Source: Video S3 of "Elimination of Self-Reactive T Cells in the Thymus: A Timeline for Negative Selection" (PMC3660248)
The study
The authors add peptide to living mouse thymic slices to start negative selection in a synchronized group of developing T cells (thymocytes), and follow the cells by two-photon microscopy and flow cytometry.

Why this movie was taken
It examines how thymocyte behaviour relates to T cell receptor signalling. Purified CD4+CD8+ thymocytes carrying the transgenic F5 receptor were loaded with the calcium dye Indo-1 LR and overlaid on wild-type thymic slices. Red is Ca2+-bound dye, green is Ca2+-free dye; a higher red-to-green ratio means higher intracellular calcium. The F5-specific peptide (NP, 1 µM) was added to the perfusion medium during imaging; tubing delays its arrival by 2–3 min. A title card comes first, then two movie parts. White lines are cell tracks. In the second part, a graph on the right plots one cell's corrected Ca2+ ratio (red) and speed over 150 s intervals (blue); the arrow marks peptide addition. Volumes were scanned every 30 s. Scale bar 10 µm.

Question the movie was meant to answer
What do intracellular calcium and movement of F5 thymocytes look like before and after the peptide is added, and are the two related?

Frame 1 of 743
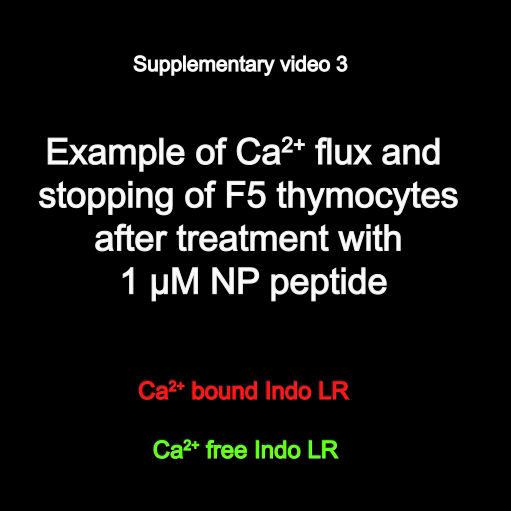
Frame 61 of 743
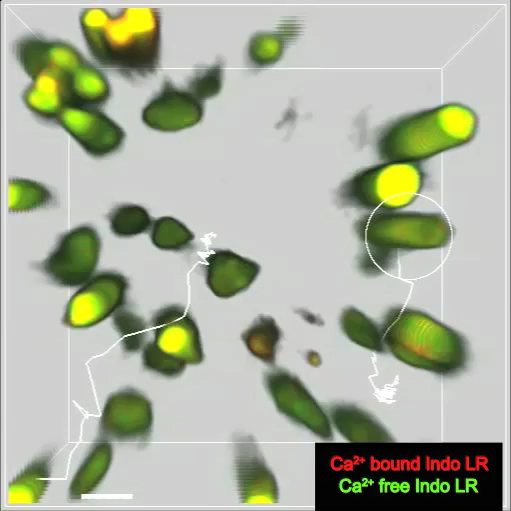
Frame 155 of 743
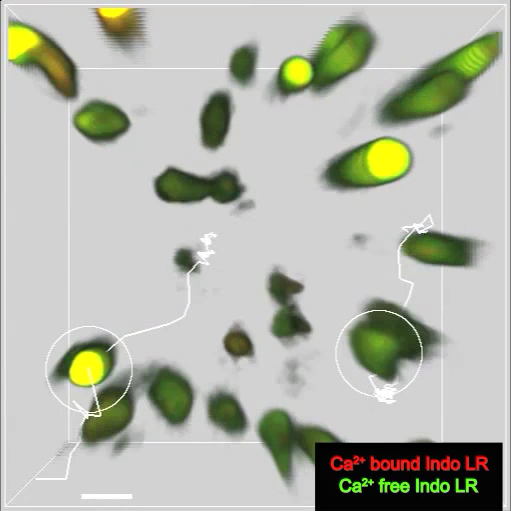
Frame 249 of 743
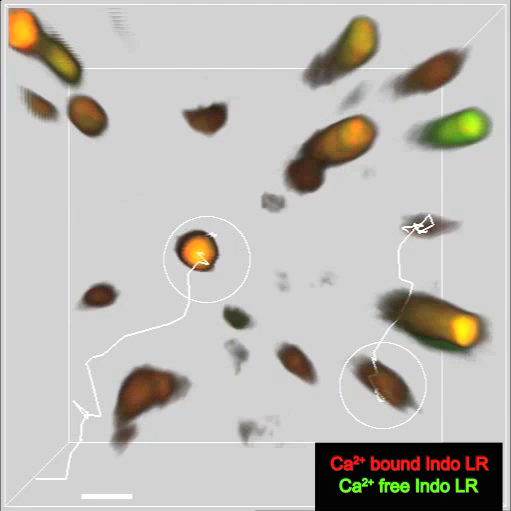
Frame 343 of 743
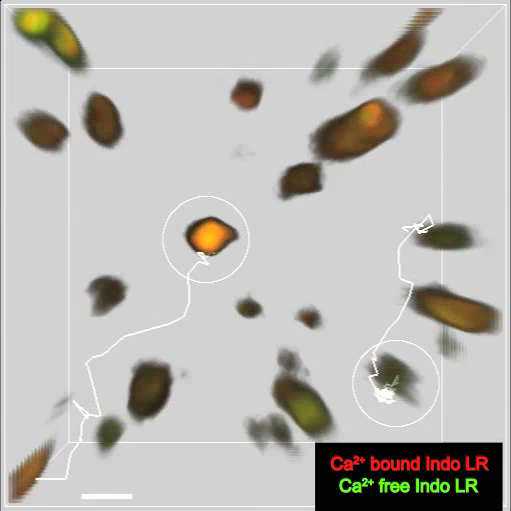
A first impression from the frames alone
The 'pause, then crawl away' of the right tracked cell may be two cells swapped at a contact. Seen: at frame 106 the circled cell is paused and olive (raised bound share). At 127 a second cell presses against it in an hourglass. By 148 the circle follows a larger, plainly Ca2+-free cell down the track, while another cell with a bound-dye streak sits at the old site. Inference: either one thymocyte left and another took its place, or the track passed to the touching cell while the paused, calcium-raised one stayed. A swap would also explain why the bound share appears to fall on departure. This weakens the earlier notes' claim of a reversible, peptide-independent pause with raised calcium.

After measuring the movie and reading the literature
Tracked cell's identity is lost in a collision
Before peptide was added, one tracked immature T cell met a neighbour of the same colour and the two could not be told apart, so this movie cannot show which of them crawled away; the first cell's small calcium signal had already fallen before they touched.

What cannot be tested comes first: the movie has no depth data and no raw dye values, so the cells cannot be separated in 3D. Everything below is one track and one event, before peptide.

The circled F5 thymocyte holds its site for about 16 volumes (frames 61-119). A neighbour leaves the cluster below and touches it at 125; the pair is one mass at 133, bilobed at 137, and two cells at 141. At 133 a peak finder returns one peak in 8 of 8 settings, while it returns at least two in 8 of 8 at 125 and 137. The circle lies on the upper lobe at 129, the centroid of the mass at 133 and the lower lobe at 137. So the rendered movie does not carry identity through this contact. The reader's doubt is justified, though it rests on essentially one volume: at 129 two lobes are still seen in 6 of 8 settings.

A swap itself is not shown. Least displacement says each cell kept its side and the track changed cell; smooth motion slightly prefers a real exchange. Brightness weakly favours exchange but varies as much within the paused cell; ratio and streak do not label the cells. I call it even.

The note's calcium argument fails. The paused cell's red/green value was about 0.79 at 61-77, 0.90 at 81-107 (8 of 8 volumes at or above 0.88) and 0.79 again at 111-121, all before contact at 125. The drop at 111 is as large as only 1.4% of 289 control steps, although I picked it after seeing it. After separation both cells sit near baseline. So the rise was temporary within the pause, the cell was paused before and after it, and no calcium-raised cell is seen staying. What caused the rise or the pause is untested.

The 'larger' circled cell at 148 is a second merge, with one peak in 8 of 8 settings at 149 and 151 and three bodies at 159.

In Video S4 the circled cells lie in large blobs in 28 of 65 circle-volumes, and in 13 of 35 on this track. That shows contacts are common, not that tracks switch.

The source passages, Figs 3, 4 and S1 do not show or discuss it. Merging of same-colour cells with track switching is a catalogued problem (PMC6049032). Consequence: this one track should not be used as evidence of a cell that pauses and then leaves. The field-wide rise after peptide does not depend on it.

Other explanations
1. Track switched, paused cell stayed (about 50%). For: displacement cost; site still occupied at 141-149 (3 of 3 volumes); visitor motile before, leaver motile after. Against: both cells must reverse direction; occupant has no raised ratio (though the paused cell had lost it already).
2. Paused cell left, visitor replaced it; track right (about 50%). For: tracked cell already moving down-track at 119-129 (y 226, 233, 247, 253); smoothness; the brighter body is the visitor before (183 v 138 at 129) and the site cell after (162 v 121 at 141). Against: longer steps; brightness of the paused cell alone ranged 104-161 (p90, frames 61-121), so this label is weak.
3. A swap explains the calcium fall (below 10%): the fall precedes contact and both separated cells are at baseline.
4. Encoding or rendering artefact (below 5%): approach, contact and separation span six distinct volumes.
5. Projection overlap only, with cells separate in z (about 35%; compatible with 1 or 2): cannot be tested here.

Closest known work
PMC6049032 (Leukocyte Tracking Database; passages opened), nearest: Table 1 lists contact between two cells of the same colour as giving 'cells merged in a single object; track interrupted or switched'. Same failure, same kind of data. Left as new: only the instance in this movie.
PMC10079262 (celltrackR; passages opened): detects tracking errors such as double tracking; not this case.
PMC5747518 (Orai1/Salsa6f; passages opened): spontaneous T-cell pauses coincide with calcium signals without antigen; mature T cells, not thymocytes.
PMC6277225 (abstract only): ERK activity and thymocyte motility negatively correlated in DP cells; different signal.
PMC3660248 (source; passages opened): does not report it.

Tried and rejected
- Mixture fit: two lobes at 125, 129 and 137; at 133 a weak left-right split, not informative.
- Peak count: the first run (one setting) showed one peak at 133; repeated over 8 settings, still one. At 125 and 121 some settings over-split (3-5 peaks), so counts above two are not cell counts.
- Brightness, R/G and bound-dye streak as identity labels: rejected.
- Field-wide ratio drift as cause of the fall: rejected, field 0.70-0.78 throughout before peptide.
- Chance step as cause of the fall: unlikely, 1.4% of 289 control steps as large; but one cell, and the step was chosen after seeing it.
- Bounce versus exchange by motion: inconclusive.
- My earlier wording that the paused cell was simply 'raised' is narrowed: it was near 0.79 in frames 61-77, already paused.

